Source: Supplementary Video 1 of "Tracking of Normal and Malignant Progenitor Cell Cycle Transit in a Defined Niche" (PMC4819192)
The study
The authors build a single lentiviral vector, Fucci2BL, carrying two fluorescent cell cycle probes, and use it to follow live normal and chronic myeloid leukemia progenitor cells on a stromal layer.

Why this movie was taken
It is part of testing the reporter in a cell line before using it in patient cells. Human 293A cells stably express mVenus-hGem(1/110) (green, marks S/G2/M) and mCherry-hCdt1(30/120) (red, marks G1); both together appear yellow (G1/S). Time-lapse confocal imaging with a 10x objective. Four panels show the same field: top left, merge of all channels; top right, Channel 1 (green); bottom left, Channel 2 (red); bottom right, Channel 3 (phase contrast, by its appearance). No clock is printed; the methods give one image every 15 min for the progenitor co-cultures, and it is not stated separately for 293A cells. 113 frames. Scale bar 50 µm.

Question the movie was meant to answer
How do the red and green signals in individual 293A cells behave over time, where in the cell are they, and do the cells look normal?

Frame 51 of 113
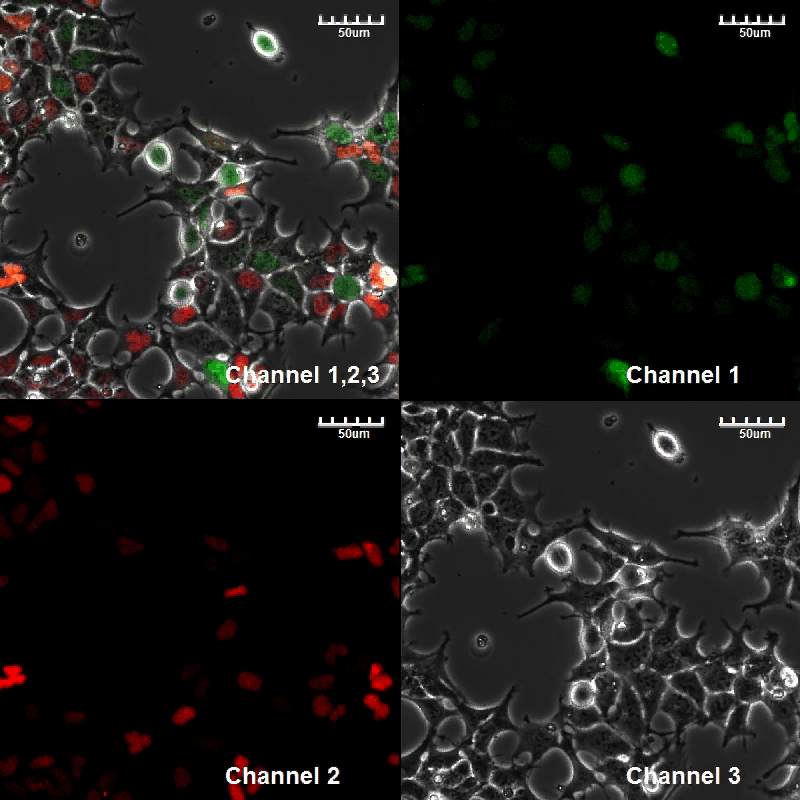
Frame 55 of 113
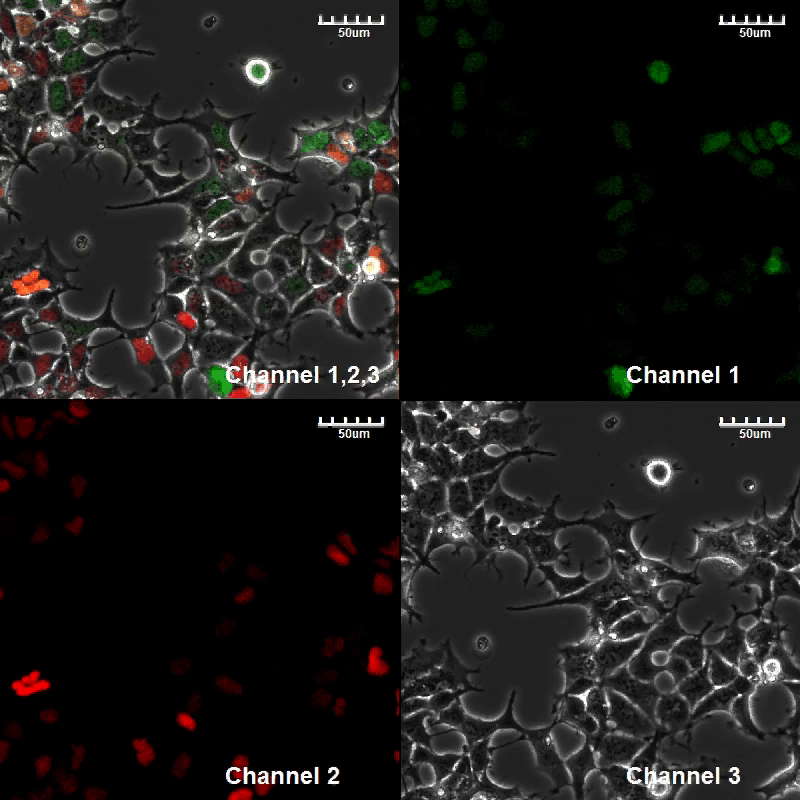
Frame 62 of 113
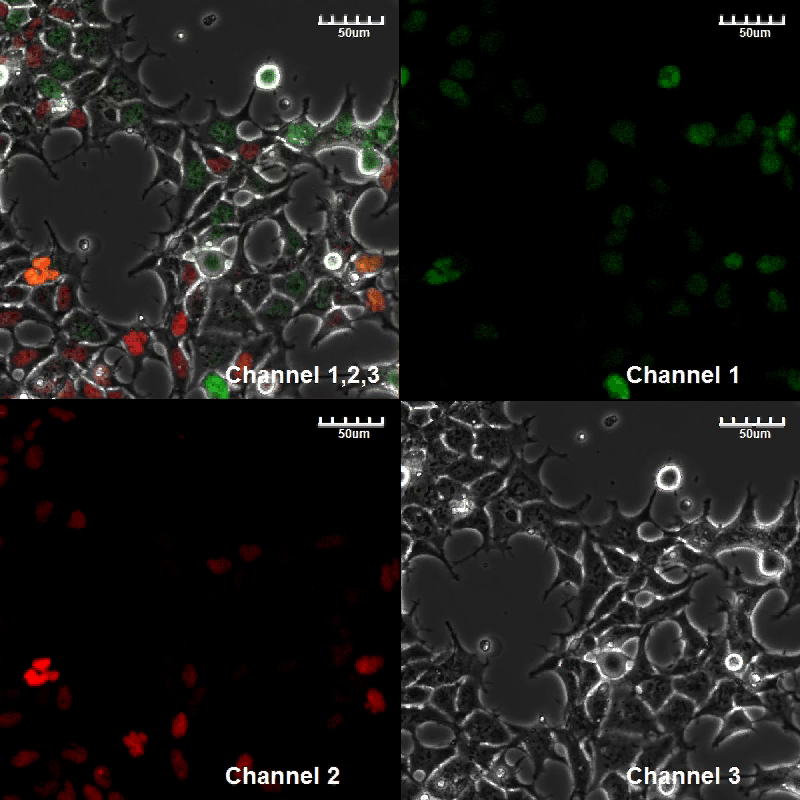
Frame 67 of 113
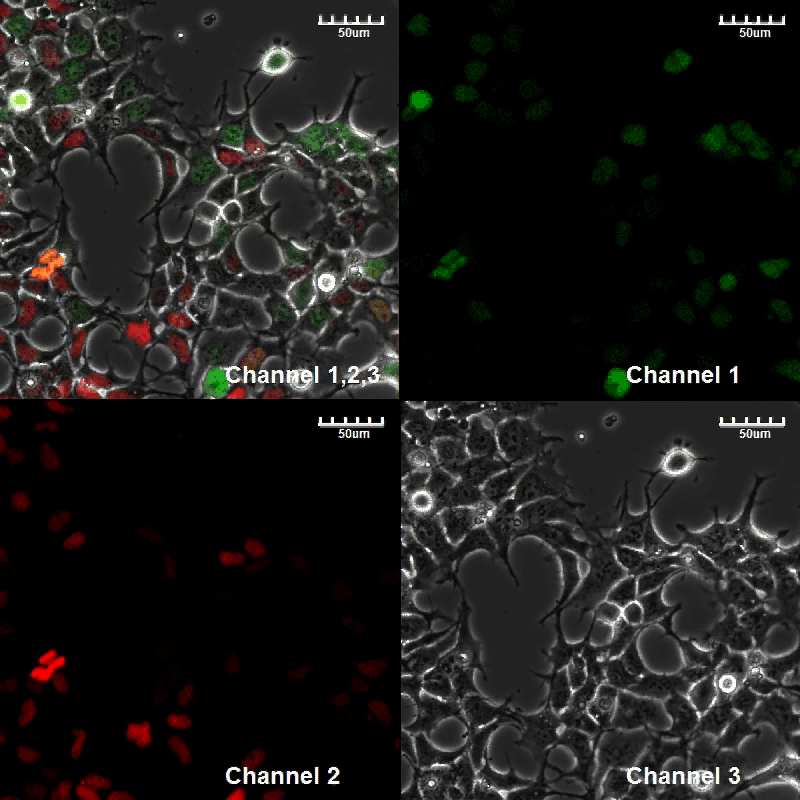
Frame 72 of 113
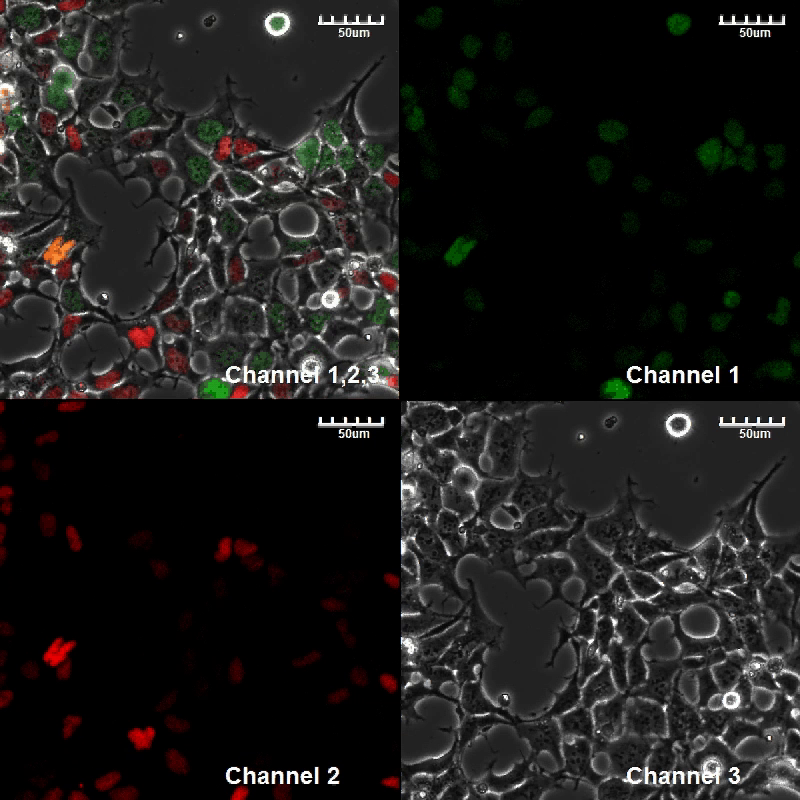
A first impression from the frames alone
A lobed cell holds both reporters for over 20 intervals, loses only mCherry-hCdt1, then stays in a geminin-positive state without dividing. Seen: both reporters fill the same lobes at about 47-71. mCherry-hCdt1 then falls over about 71-81 while mVenus-hGem stays roughly level, and mVenus-hGem remains alone and undivided to 113. Known: geminin-reporter accumulation needs APC/C off, and loss of the Cdt1(30/120) fragment needs SCF-Skp2 in S phase. Inference: the two switches may be uncoupled here, with APC/C inactivated long before Skp2-dependent Cdt1 destruction, so the cell may pause at the G1/S boundary. Failed cytokinesis with polyploidy, saturated degradation from very high reporter expression, or two overlapping cells are alternatives. Overlap is less likely because the same lobes change signal selectively.

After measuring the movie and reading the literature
One lobed cell stays double-coloured unusually long
One very bright cell with a lobed nucleus carried the red (G1) and green (S/G2/M) cell cycle markers together for at least about 10 hours, against a published median near 4 hours, then lost the red at near-ordinary speed; the cause was not tested.

Said first: no replication marker, DNA dye or z-stack exists here, so the proposed cause cannot be tested, and everything below rests on one cell.

The cell is real. It enters from the left edge by frame 38 with a nucleus of three or four lobes, already very red and faintly green. Green more than doubles while red stays near 200; red then falls from about frame 71 to nothing by 83, and green alone remains to the end. At 15 min per frame, inferred from Fig. 2b's labels, both colours are present for at least 10.5 h. The paper's median yellow phase is 4.08 h.

Green was therefore not level throughout. And the final green-only time, about 7.5 h, is shorter than a normal S/G2/M of 11 h, so staying undivided means nothing.

What stands out is the lag between green reaching half its plateau and red halving: 30.7 frames, against -1.5 to +7.8 in five other cells. That is 1 of 6 cells. Three further cells gave only lower bounds of about 2-8.5 frames, so the comparison is small and leans towards short lags. I had suspected that the clipped display exaggerates the contrast; simulating dimmer versions of the cell gave lags of 20.5-30.7 frames, so it does not. Bleed-through fails, since another cell shows no green at similar red. Stacking fails, since the same lobes change together. Red loss is near-ordinary: 10.2 frames, slightly above six ordinary cells (4.2-9.8) and below the two other bright cells (11.9, 17.2).

Whether the two switches are uncoupled cannot be told. Weakened APC/C-Cdh1 would give this curve; so would a strongly expressed geminin fragment that is not fully cleared, or S phase already running, since yellow cells of this reporter type have 2-4 C DNA. Among two other lobed, very red cells, one had a short lag and one an intermediate lag, so lobes do not predict it. Movie S2 shows the same order but only about 4 h of overlap.

The source paper pictures what appears to be this cell in Fig. 2b without comment, and its Supplementary Fig. 2a also contains lobed or fragmented red nuclei. Partial APC/C inactivation hours before G1/S is published, but only after quiescence exit.

The result is an outlier of a known overlap, useful mainly as a caution when timing yellow phases. A PCNA or PIP reporter with nuclear number and expression level recorded would decide the cause.

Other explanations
1. True early or partial APC/C-Cdh1 inactivation with a G1/S delay (first reader's idea), about 20%. For: green more than doubles while red is still high; survives the display control. Against: incomplete clearance of a strongly expressed fragment gives the same curve; no S-phase marker; 1 of 6 measured cells.
2. S phase already under way with late red loss, about 15%. For: yellow Fucci(SA)5 cells have 2-4 C DNA. Against: once begun, red loss is not slow; undecidable without PCNA.
3. Two stacked cells, below 3%. Against: same lobes carry both colours, move together for about 40 frames and lose red together.
4. Bleed-through, below 1%. Against: green 0 at red 158 in another cell; green persists after red is gone; crosstalk correction on.
5. Saturated red degradation, about 2%. For: roughly linear fall, slightly slower than the six ordinary cells. Against: only 10.2 frames against up to 9.8, and 11.9-17.2 in the other two bright cells.
Failed cytokinesis or mitotic slippage could explain the lobes, but its mitosis was never in view; final area about 620 px against roughly 350 px for typical nuclei fits higher ploidy without proving it.

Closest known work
PMC4819192 (source, opened): nearest. Same reporter, order and overlap class with its median; the outlier is pictured in Fig. 2b but not discussed.
PMC10958192 (opened, passages): Fucci(SA) marks the G1-to-S process and yellow Fucci(SA)5 cells have 2-4 C DNA; HeLa, no lobed outlier in the passages read.
PMC7705701 (opened, passages): red+green HeLa-Fucci(SA) cells are read as early S; no prolonged single cell in the passages read.
PMC12488482 (opened, passages): a geminin-based sensor shows partial APC/C inactivation hours before G1/S; differs in being transient, only after quiescence exit and not in later cycles, in MCF-10A.
PMC11219882 (opened, passages): PIP-FUCCI Cdt1(1-17) is lost within 30 min of S start; the marker needed here.
Search results only, not opened: PMC5177773 (Fucci in polyploid giant cells after paclitaxel), PMC13672370 (slippage and deformed nuclei), PMC554097 (no tetraploidy checkpoint).
Left as new: one untreated 293A cell with a lag of about 7.7 h. No paper opened reports that.

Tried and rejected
Bleed-through. Stacked cells. Display clipping as the source of the lag (my own earlier idea; rejected by). Strongly slowed red loss. Lobes or red brightness as sufficient cause (lower lobed cell). Arrest in green (only about 7.5 h seen). Automatic linking gave mostly short tracks (62 of 1310 with 20 or more frames), so few comparators were usable. The upper right-edge cell is contaminated by a rounded dying green cell around frames 50-58 and its lag was not measured.

